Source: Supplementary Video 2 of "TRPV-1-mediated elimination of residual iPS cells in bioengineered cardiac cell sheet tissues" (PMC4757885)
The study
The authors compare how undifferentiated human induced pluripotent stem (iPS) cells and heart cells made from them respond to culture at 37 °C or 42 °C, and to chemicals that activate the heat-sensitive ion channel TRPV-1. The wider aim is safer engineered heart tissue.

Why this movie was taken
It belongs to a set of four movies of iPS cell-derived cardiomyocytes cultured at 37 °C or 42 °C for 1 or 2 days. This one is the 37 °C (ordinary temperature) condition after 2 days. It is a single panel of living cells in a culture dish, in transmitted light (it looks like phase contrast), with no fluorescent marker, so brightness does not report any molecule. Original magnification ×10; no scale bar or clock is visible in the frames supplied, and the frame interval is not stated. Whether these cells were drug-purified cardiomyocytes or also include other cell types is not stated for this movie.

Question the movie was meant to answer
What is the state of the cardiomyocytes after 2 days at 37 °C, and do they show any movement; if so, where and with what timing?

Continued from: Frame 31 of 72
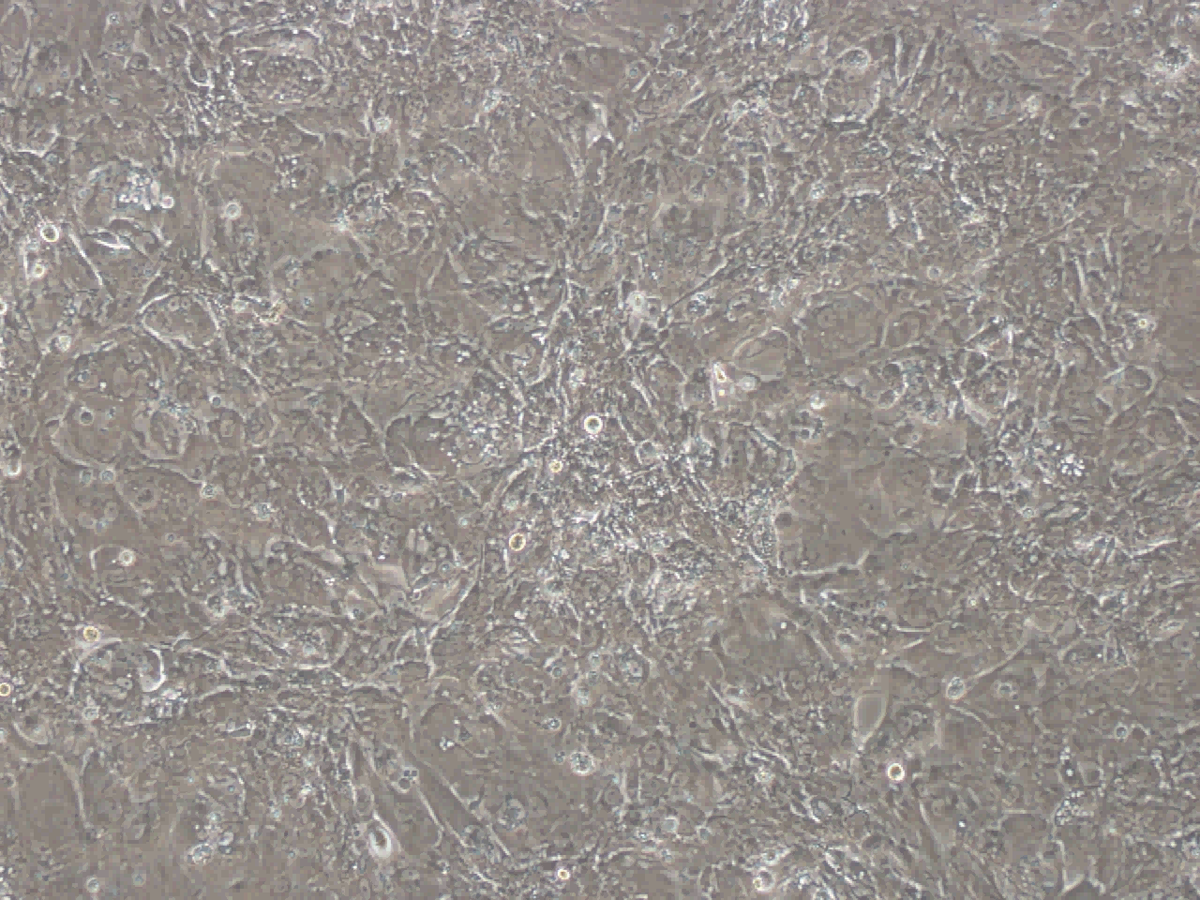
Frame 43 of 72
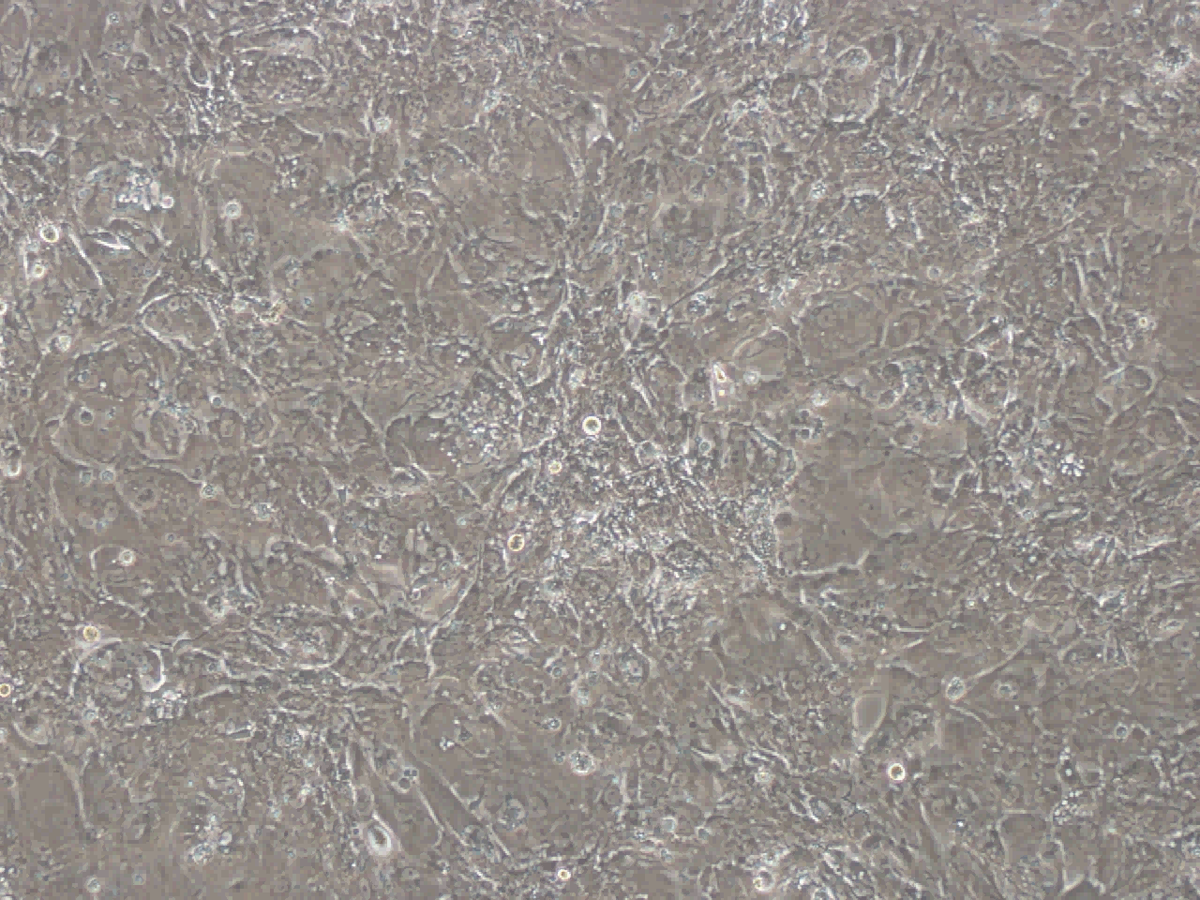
The heart cells rest until frame 42 and then start a third beat. At frame 43 the patch's three bright rounded cells have moved together away from the smooth oval cell, the margin beside the large flat cell has drawn in, and the small ringed cell is again in view there. About three-quarters of the stroke is done within this one frame, and distant granular areas have gone about as far through theirs.

The strokes now begin about fifteen and a half frames apart, with a still phase of roughly eleven frames between them. Such even spacing is what pacemaking membranes produce when each diastolic drift to threshold takes the same time. The rate in beats per minute cannot be given without the frame interval.

Separate groups of cells, some with motionless smooth cells lying between them, have started within one frame of each other in all three beats. Electrical coupling explains this better than one patch tugging on the rest, because the groups move in their own directions. The loose cells beside the oval and flat cells keep creeping through the rest.

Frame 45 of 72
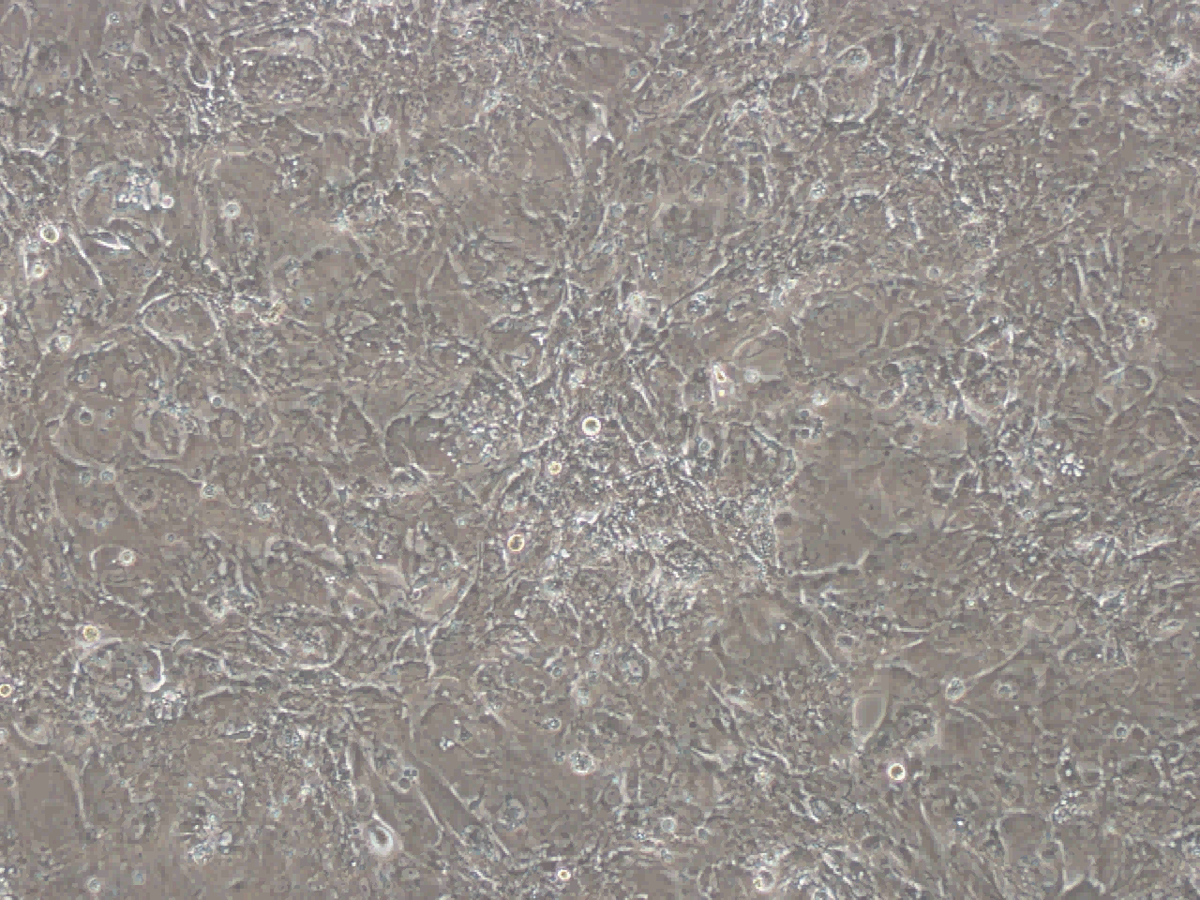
The heart cells reach and hold full shortening in the third beat. By frame 44 the central patch has completed its stroke and at frame 45 it is still there: its three bright rounded cells stay displaced away from the smooth oval cell, the margin beside the large flat cell stays drawn in, and the small ringed cell remains clear in outline. Nothing has yet begun to relax.

This plateau of about two frames has appeared in every beat. It fits cardiomyocytes whose cytosolic calcium is still high enough to keep cross-bridges attached and cycling, before pumps and exchangers win. The rounded cells riding on the patch end up as far displaced as in the earlier beats, so the force against the same elastic surroundings is probably similar each time.

Granular areas far from the patch also hold their displaced positions over these frames, so the plateau is shared across the sheet. The oval and large flat cells remain still. The cell beside the oval cell turns rounder while creeping on in its usual direction, independent of the beat.

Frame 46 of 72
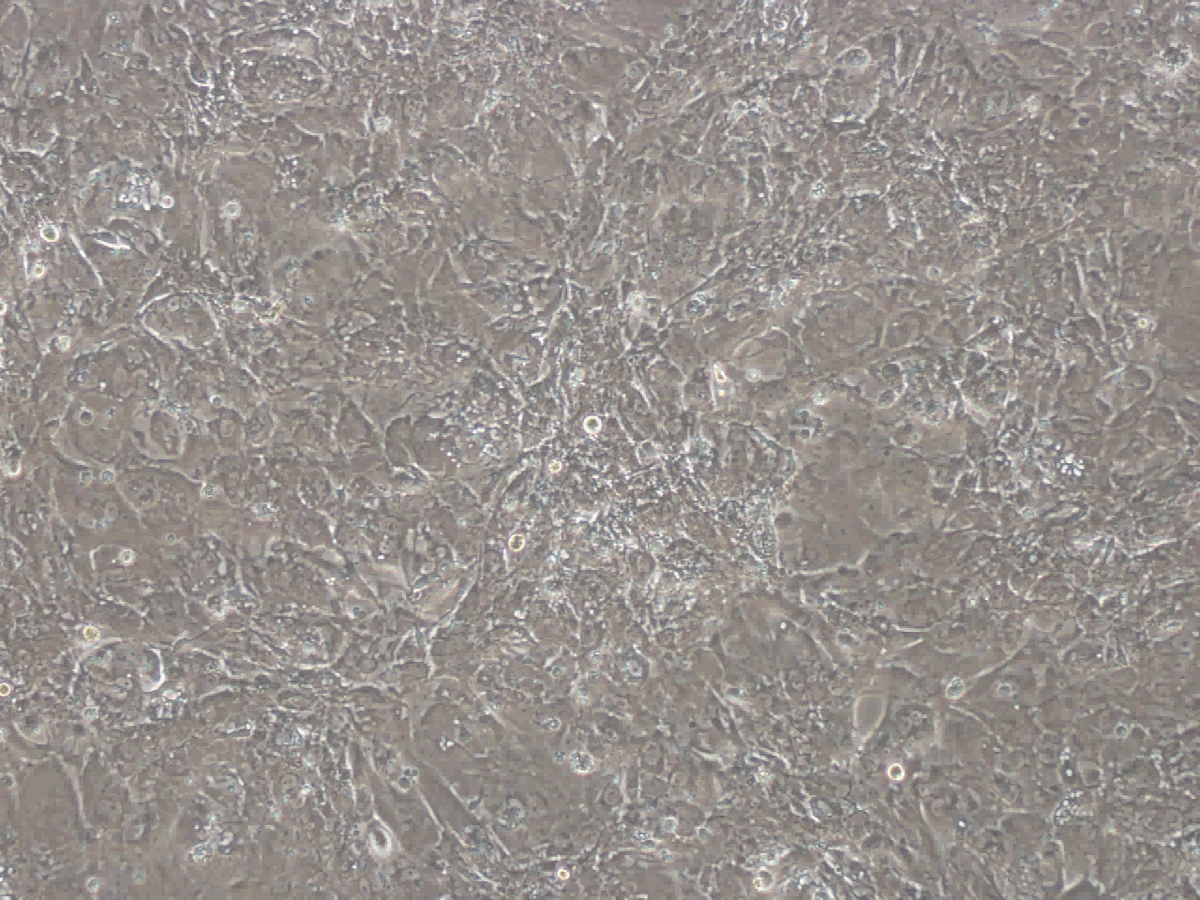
The heart cells relax in this step. The patch's three bright rounded cells move back together toward the smooth oval cell, the margin beside the large flat cell springs outward, and the small ringed cell fades. The patch is left a little short of its full resting arrangement, with most of the return done in a single frame.

Movement away after a long rest, a plateau of about two frames and then a fast return is the sequence of both earlier beats. Outward is therefore shortening, and this return follows calcium reuptake, cross-bridge release and elastic recoil. The small ringed cell marks the phase well: it is clear when the patch is shortened and lost when it relaxes.

Distant granular areas and rounded cells return in the same step, in their own directions, so the relaxation spans the sheet as the stroke did. The video also redraws fine texture in this frame, but a redraw alone would not send separate areas back along the paths they came by. The oval and large flat cells stay put.

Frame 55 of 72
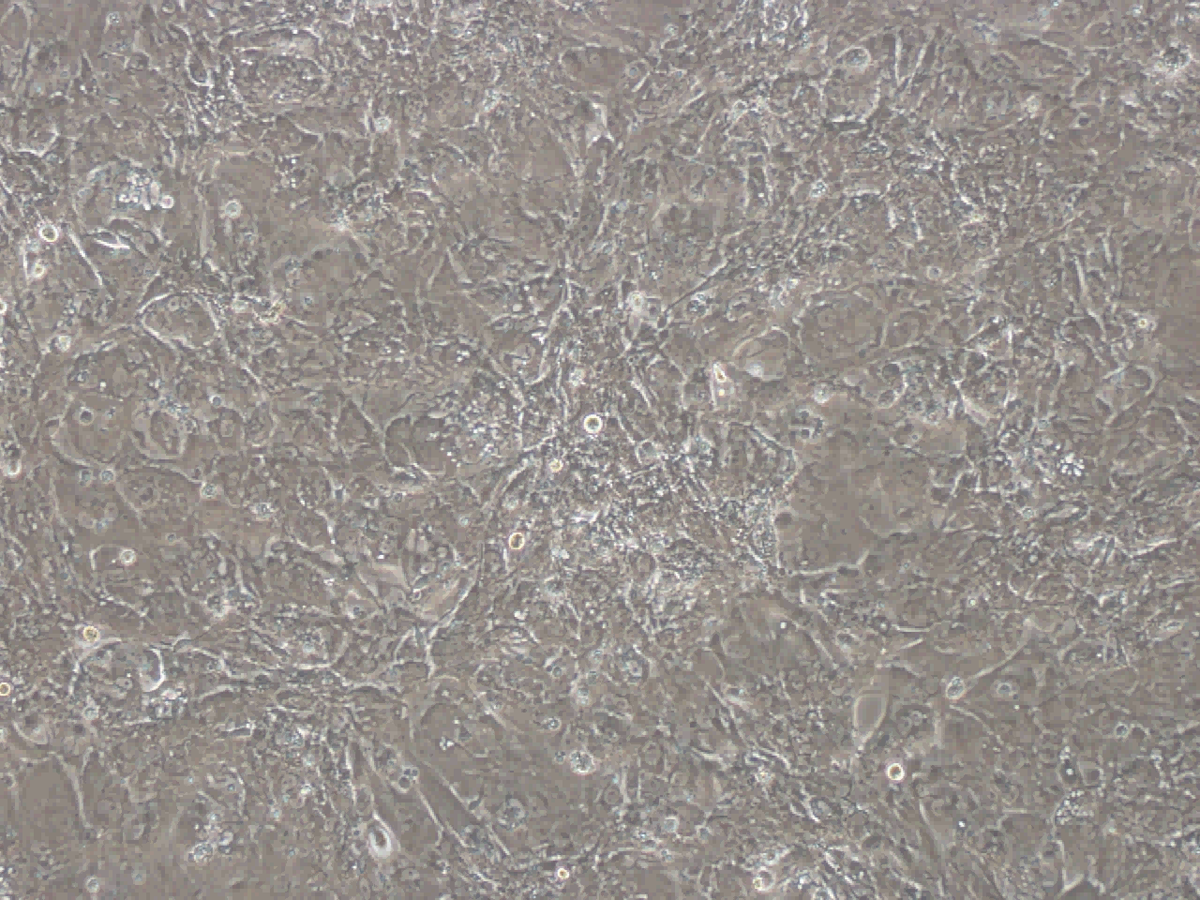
The heart cells settle the last trace of the third beat and then rest. Over the first few frames the patch's three bright rounded cells complete the short remaining distance toward the smooth oval cell; from about frame 49 they and the granules lie still, and distant granular areas are equally quiet. The small ringed cell at the patch margin shows no new abrupt change.

A slow tail after a fast return is normal for relaxing cardiomyocytes, as the last calcium is cleared and stretched matrix recovers its shape, although lagging video redraw could lengthen it. In the rest that follows, calcium pumps would keep cytosolic calcium low while pacemaking currents slowly bring the membrane toward threshold. With strokes about fifteen and a half frames apart so far, the next is expected near frame 58.

The rounded cell beside the oval cell has now crept onto the oval cell's edge, and the one beside the large flat cell has advanced more slowly in the same direction. They move while the muscle rests, so they are travelling over the sheet and are not part of relaxation.

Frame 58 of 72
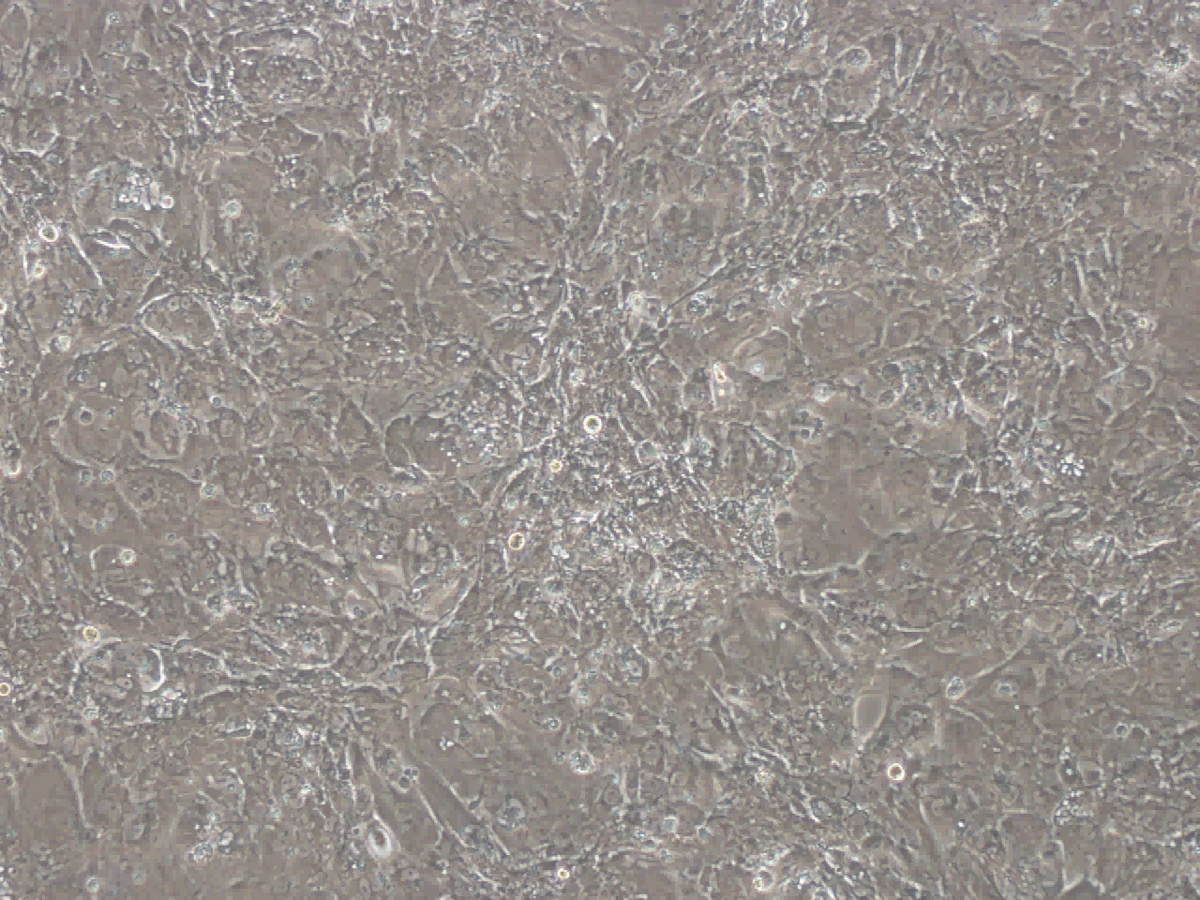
The heart cells are caught at the very start of a fourth beat. They lie quiet for the first two frames; in the last they have made only about a seventh of the usual stroke, most easily seen at the central patch margin beside the large flat cell, which begins to draw inward. The patch's bright rounded cells have just started to move away from the smooth oval cell, and granular areas elsewhere show a comparably small first movement.

Because this frame falls so early in the stroke, it is a good test of timing: no distant area is already well into its contraction while the patch is starting. The groups therefore begin within a fraction of a frame of each other, as expected of a sheet joined by gap junctions.

The interval since the third stroke is again about fifteen and a half to sixteen frames, so the rhythm is regular over four beats. That suits spontaneous pacemaking with similar rests each time. The rounder look of the cell now over the oval cell's edge belongs to its one-way travel and not to the beat.

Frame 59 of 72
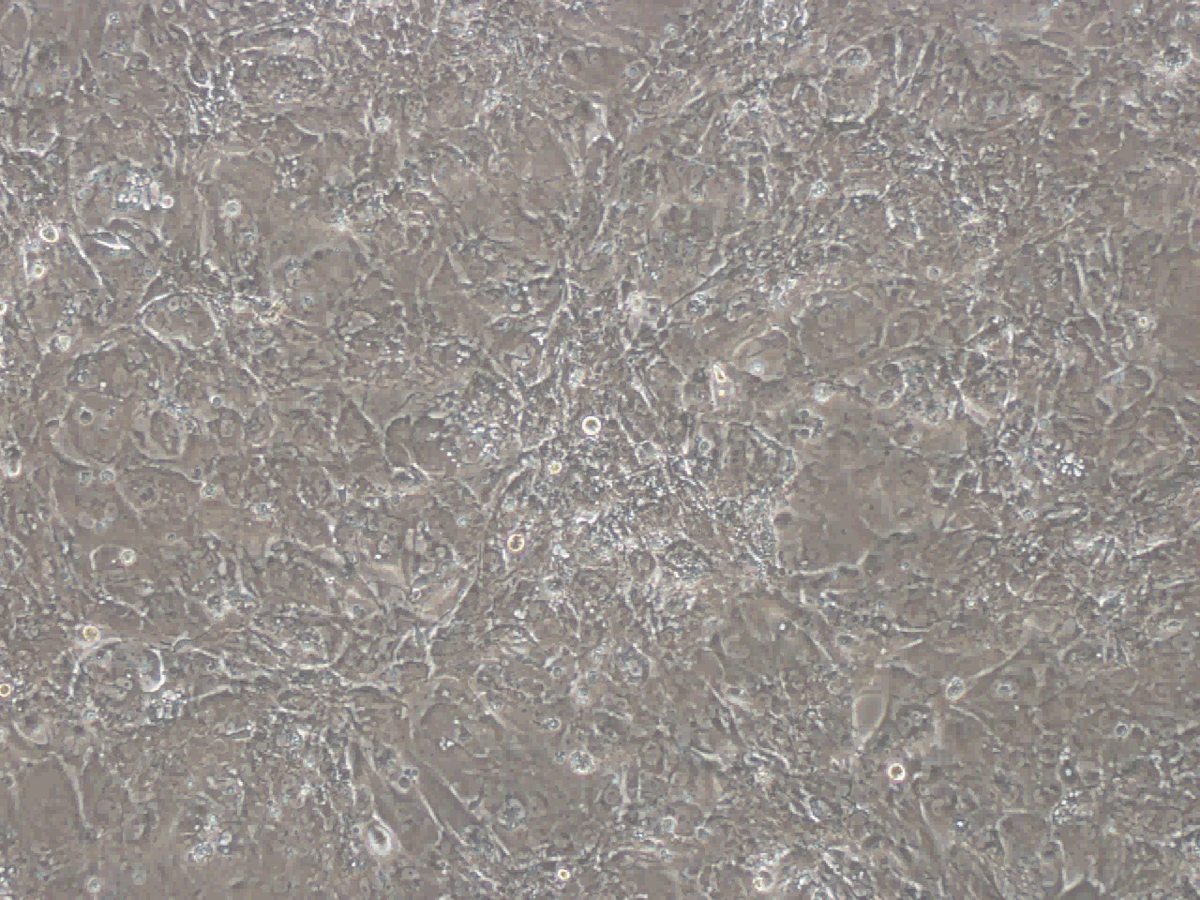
The heart cells make the main part of their fourth contraction. The patch's three bright rounded cells shift together away from the smooth oval cell, the margin beside the large flat cell pulls strongly inward, and the small ringed cell comes back into view there. About four-fifths of the full stroke is complete, up from about a seventh one frame before, so shortening takes roughly one frame to develop.

Distant granular areas and rounded cells move in this same step, each in the direction it took in earlier beats. Small groups shortening toward their own centres, all at once, is what a rapidly conducted action potential would produce. Calcium then rises in all the connected cells together and their sarcomeres shorten together.

The bodies of the oval and large flat cells hold still although active cells shorten directly alongside. They may be non-muscle cells, or muscle too thinly spread and firmly attached to shorten visibly. Going by the earlier beats, one or two frames of held tension should follow, and then a quick return.

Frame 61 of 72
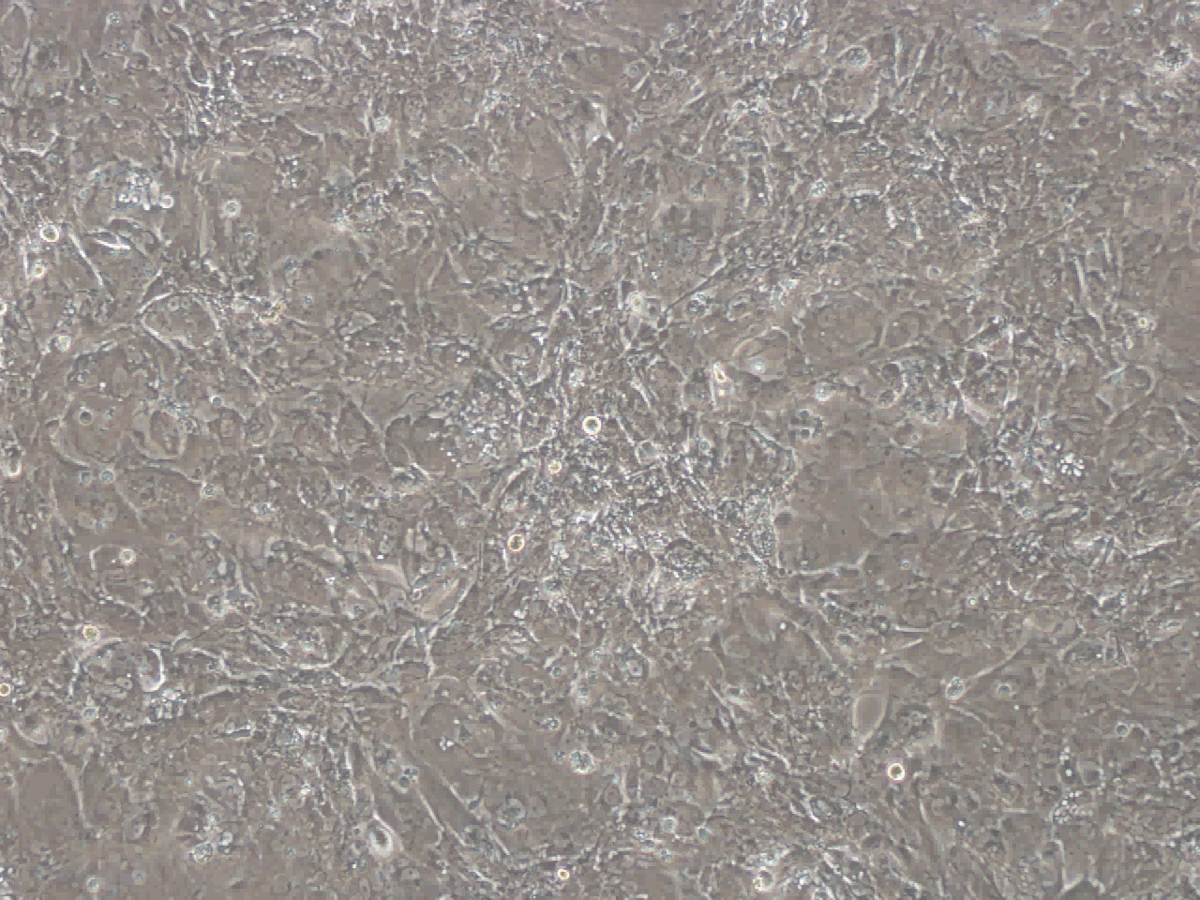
The heart cells reach the peak of the fourth beat and then relax. At frame 60 the central patch is fully shortened, its three bright rounded cells displaced as far from the smooth oval cell as in earlier beats. By frame 61 they have come about half of the way back, the margin beside the large flat cell has recoiled more than half, and the small ringed cell there has blurred.

Distant granular areas, including those around and below the cell with the crescent-shaped edge, also recoil in this step. The fall in calcium and release of cross-bridges therefore begin at about the same time throughout the sheet.

The displacement pattern closely repeats that of the first three beats, with the same cells moving in the same directions by about the same amount. A video redraw coincides with frame 61, but the change is a partial return along the path of the stroke and differs in direction from place to place, which a redraw would not imitate. The oval and large flat cells keep their outlines.

